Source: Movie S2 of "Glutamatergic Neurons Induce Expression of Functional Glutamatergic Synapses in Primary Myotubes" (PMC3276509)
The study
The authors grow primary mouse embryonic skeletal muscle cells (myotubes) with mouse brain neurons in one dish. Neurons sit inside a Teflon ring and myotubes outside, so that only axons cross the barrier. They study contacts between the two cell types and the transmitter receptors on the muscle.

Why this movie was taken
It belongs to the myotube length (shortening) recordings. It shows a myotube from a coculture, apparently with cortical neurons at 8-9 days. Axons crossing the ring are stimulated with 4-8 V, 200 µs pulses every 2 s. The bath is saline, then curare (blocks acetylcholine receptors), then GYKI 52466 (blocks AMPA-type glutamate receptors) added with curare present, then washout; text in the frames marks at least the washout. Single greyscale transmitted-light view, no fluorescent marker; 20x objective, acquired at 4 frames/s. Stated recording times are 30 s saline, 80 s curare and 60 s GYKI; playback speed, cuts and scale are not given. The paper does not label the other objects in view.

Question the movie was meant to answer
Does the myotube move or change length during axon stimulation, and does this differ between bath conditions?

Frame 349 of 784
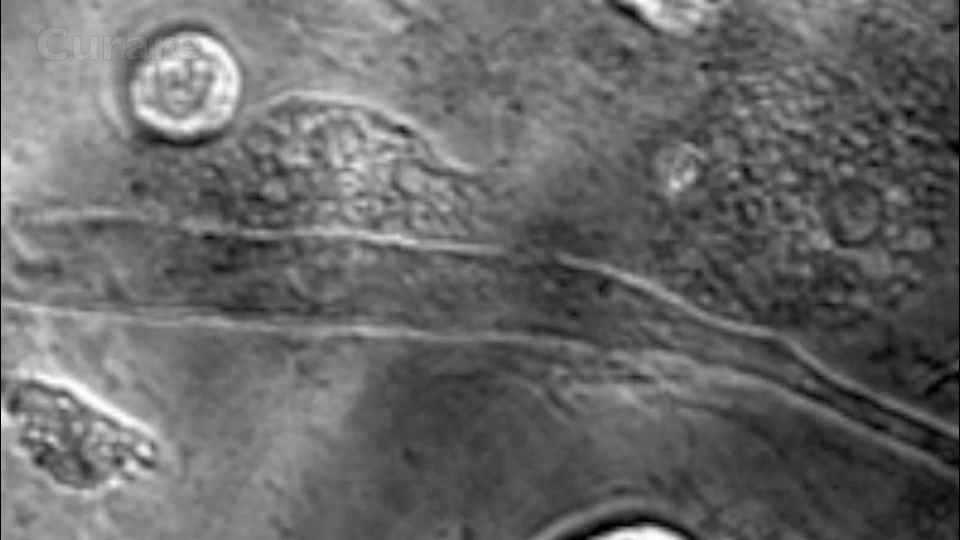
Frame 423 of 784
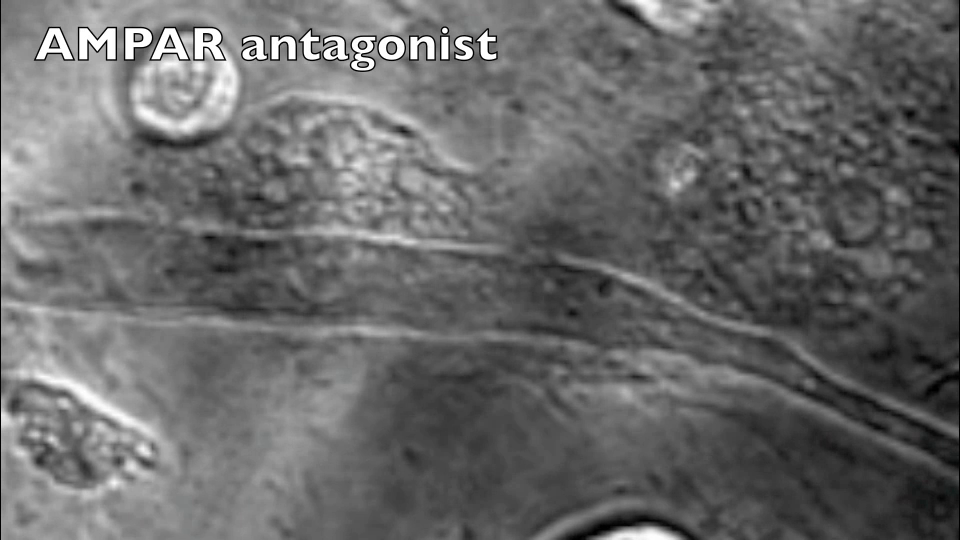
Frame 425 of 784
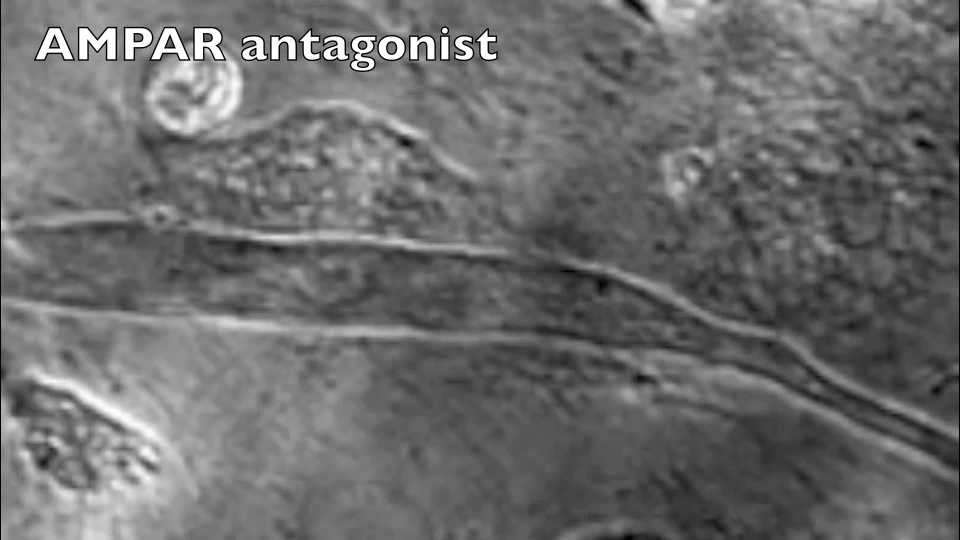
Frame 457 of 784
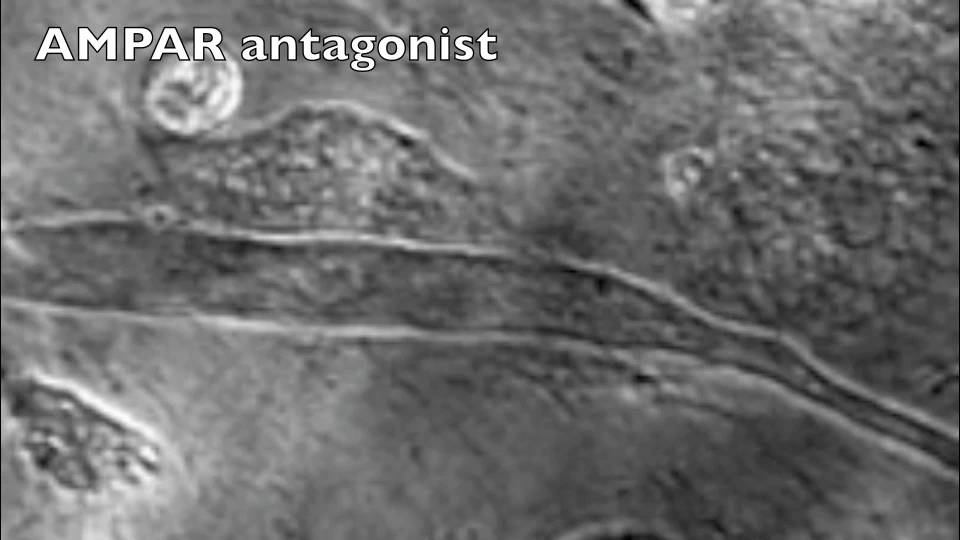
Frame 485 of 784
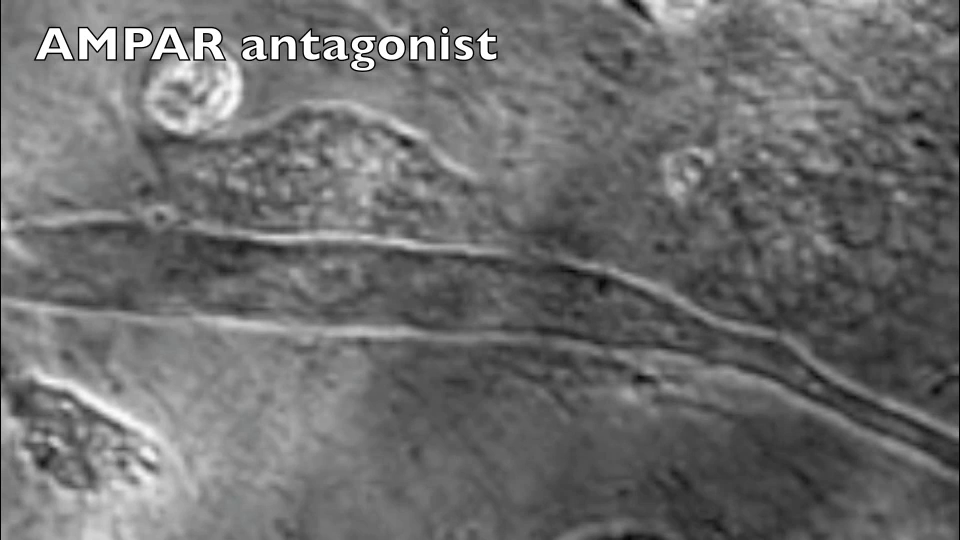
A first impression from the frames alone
Two half-sized twitches on an unbroken rhythm: a graded rather than all-or-none loss. The peaks at 353 and 395 keep the 42 to 44 frame spacing but move the taper only about half as far, with a drawn-out relaxation; the second is slightly larger than the first. A muscle cell that fires a full action potential would be expected to twitch fully or fail once its synaptic input drops below threshold. Intermediate twitches suggest, as inference, graded local depolarisation in an immature myotube, fewer sarcomeres recruited, or weaker and slower calcium handling from fatigue. The second being larger fits neither steady drug arrival nor steady fatigue well. The images run on without a cut from the curare-labelled footage, so the bath is uncertain.

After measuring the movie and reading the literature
Two smaller muscle twitches in a recycled clip
In one muscle cell, the last two of six twitches in a single clip are about half size, but parts of that clip are shown again under the saline, curare and washout labels and each full twitch fills about one camera image, so neither the drug present nor a graded muscle response can be established.

The cause of the small twitches cannot be tested here: there is no voltage, no calcium from this cell, no stimulus record and no reliable record of the bath.

What is seen is narrow. One myotube twitches six times in one continuous clip, and 2 of the 6 twitches are small: 1.8 and 2.4 pixels at frames 353 and 395, against 3.9-4.3 pixels for the four before, with tracking noise near 0.02 pixel. The rhythm does not break. The small twitches have the full twitch's spatial pattern, scaled down over the whole visible cell. In the next clip no twitch is found, although an artificial twitch of one tenth size is recovered in the mid-right myotube. The first reader's observation stands.

Its meaning does not follow, for two reasons. First, the labels do not identify the bath. Parts of the clip are shown again as 'saline' and 'washout', so 8 of the 14 displayed twitches are copies. Copies match beat for beat and share pixel-level residuals, whereas successive beats do not; drift of two neighbouring structures between twitches also agrees across copies, though myotube and debris drift discriminate less well. Movie S1 likewise repeats a calcium sequence under three labels. These are illustrative movies, and this says nothing direct about the averages in Figure 1C. Two published corrections could not be opened.

Second, each full twitch fills about one camera image, and the flanking half-displacements are blended frames, so part of the 'drawn-out relaxation' is blending. The residual after the peak is as large in pixels for small twitches as for full ones, as a shift in sampling time might give. Small peaks keep sharp edges, unlike known blends, although fits slightly favoured a blend.

Other measurements also count against a simple drug effect. The second small twitch exceeds the first, and the fourth twitch is already lower, at 0.9 by peak and 0.71-0.79 by whole shape. I put a real contraction weakened by drug at about 45%, camera timing at 25%, and fatigue or fewer active axons at 25%. Graded depolarisation cannot be separated from smaller calcium release after a spike.

The paper reports presence, block and return as condition means. The nearest paper I opened shows graded calcium in myotubes driven by light. What is left as new is two small nerve-evoked twitches in one cell, in an uncertain bath. The original image stack with stimulus times would settle it.

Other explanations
1. Camera sampling (about 25%): at the stated 4 images/s a shifted, dropped or late image could catch an unchanged twitch part-way. FOR: absolute residual after the peak hardly changes while the peak halves; one image per full twitch. AGAINST: four fairly stable beats, then two low ones; no double edge, though a short exposure would leave none. Phase could not be reconstructed. Not excluded.
2. Fatigue, calcium-handling change or fewer axons firing without drug (about 25%). FOR: beat 4 already lower. AGAINST: partial recovery at 395. No vehicle or long-stimulation footage was available.
3. Editing blend of rest and full peak (about 4%): edge sharpness argues against it, but blend fits were about 6% better than warp fits for both small peaks, so it is not fully closed.
4. Drift, focus or tracking noise (about 1%): rejected; signal some 30-140 times noise in taper and mid-right.
5. Graded subthreshold depolarisation, rather than smaller calcium release after a spike: a sub-case of the best explanation, not separable here.

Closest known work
Nearest: PMC5593883 (opened in part): C2C12 myotubes driven by light; whole-cell calcium peak is plotted against laser power in one cell. Same: myotube response measured against drive. Differs: calcium not contraction, light not synapse, no receptor antagonist. Left as new: only that 2 of 6 nerve-evoked twitches in one myotube were small, in an uncertain bath.
PMC3276509 (source, opened): same preparation and block; condition averages only.
PMC5095645 (opened in part): rat myotubes show subthreshold potentials and 10-20% spike-amplitude variation, attributed to partial fusion or branching. Differs: spontaneous, no neurons, no twitch size.
PMC7599749 (opened in part): contractions in a nerve-muscle coculture stop with tubocurarine and recover through irregular spasms. Differs: frequency, not size.
PMC4672046 (opened in part): functional NMJ cultures; no graded twitch in the passages read.
Six topic searches found no graded twitch during AMPA-receptor block.

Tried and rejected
First tracker had a sign error; discarded and rewritten. Long-window residual test for reuse was confounded by slow drift, with successive beats correlating up to 0.49, and it gave about zero for the 151-169 tail (-0.08 to 0.13); the tail match therefore rests on the rms minimum at offset 254 in a check. Whole-trace correlations between copies include the twitches, so rest-only windows were added. Warp against blend fits for 353 and 395 were inconclusive and slightly favoured blending. Camera cadence could not be fixed (spectral peaks near 5 and 10 frames). Only every second frame was decoded. The last frames of Movie S1 (395-397) were not counted as a half-sized event: the cell is dim and the background raised. My earlier wording 'drops in one step' was narrowed because beat 4 is already lower.

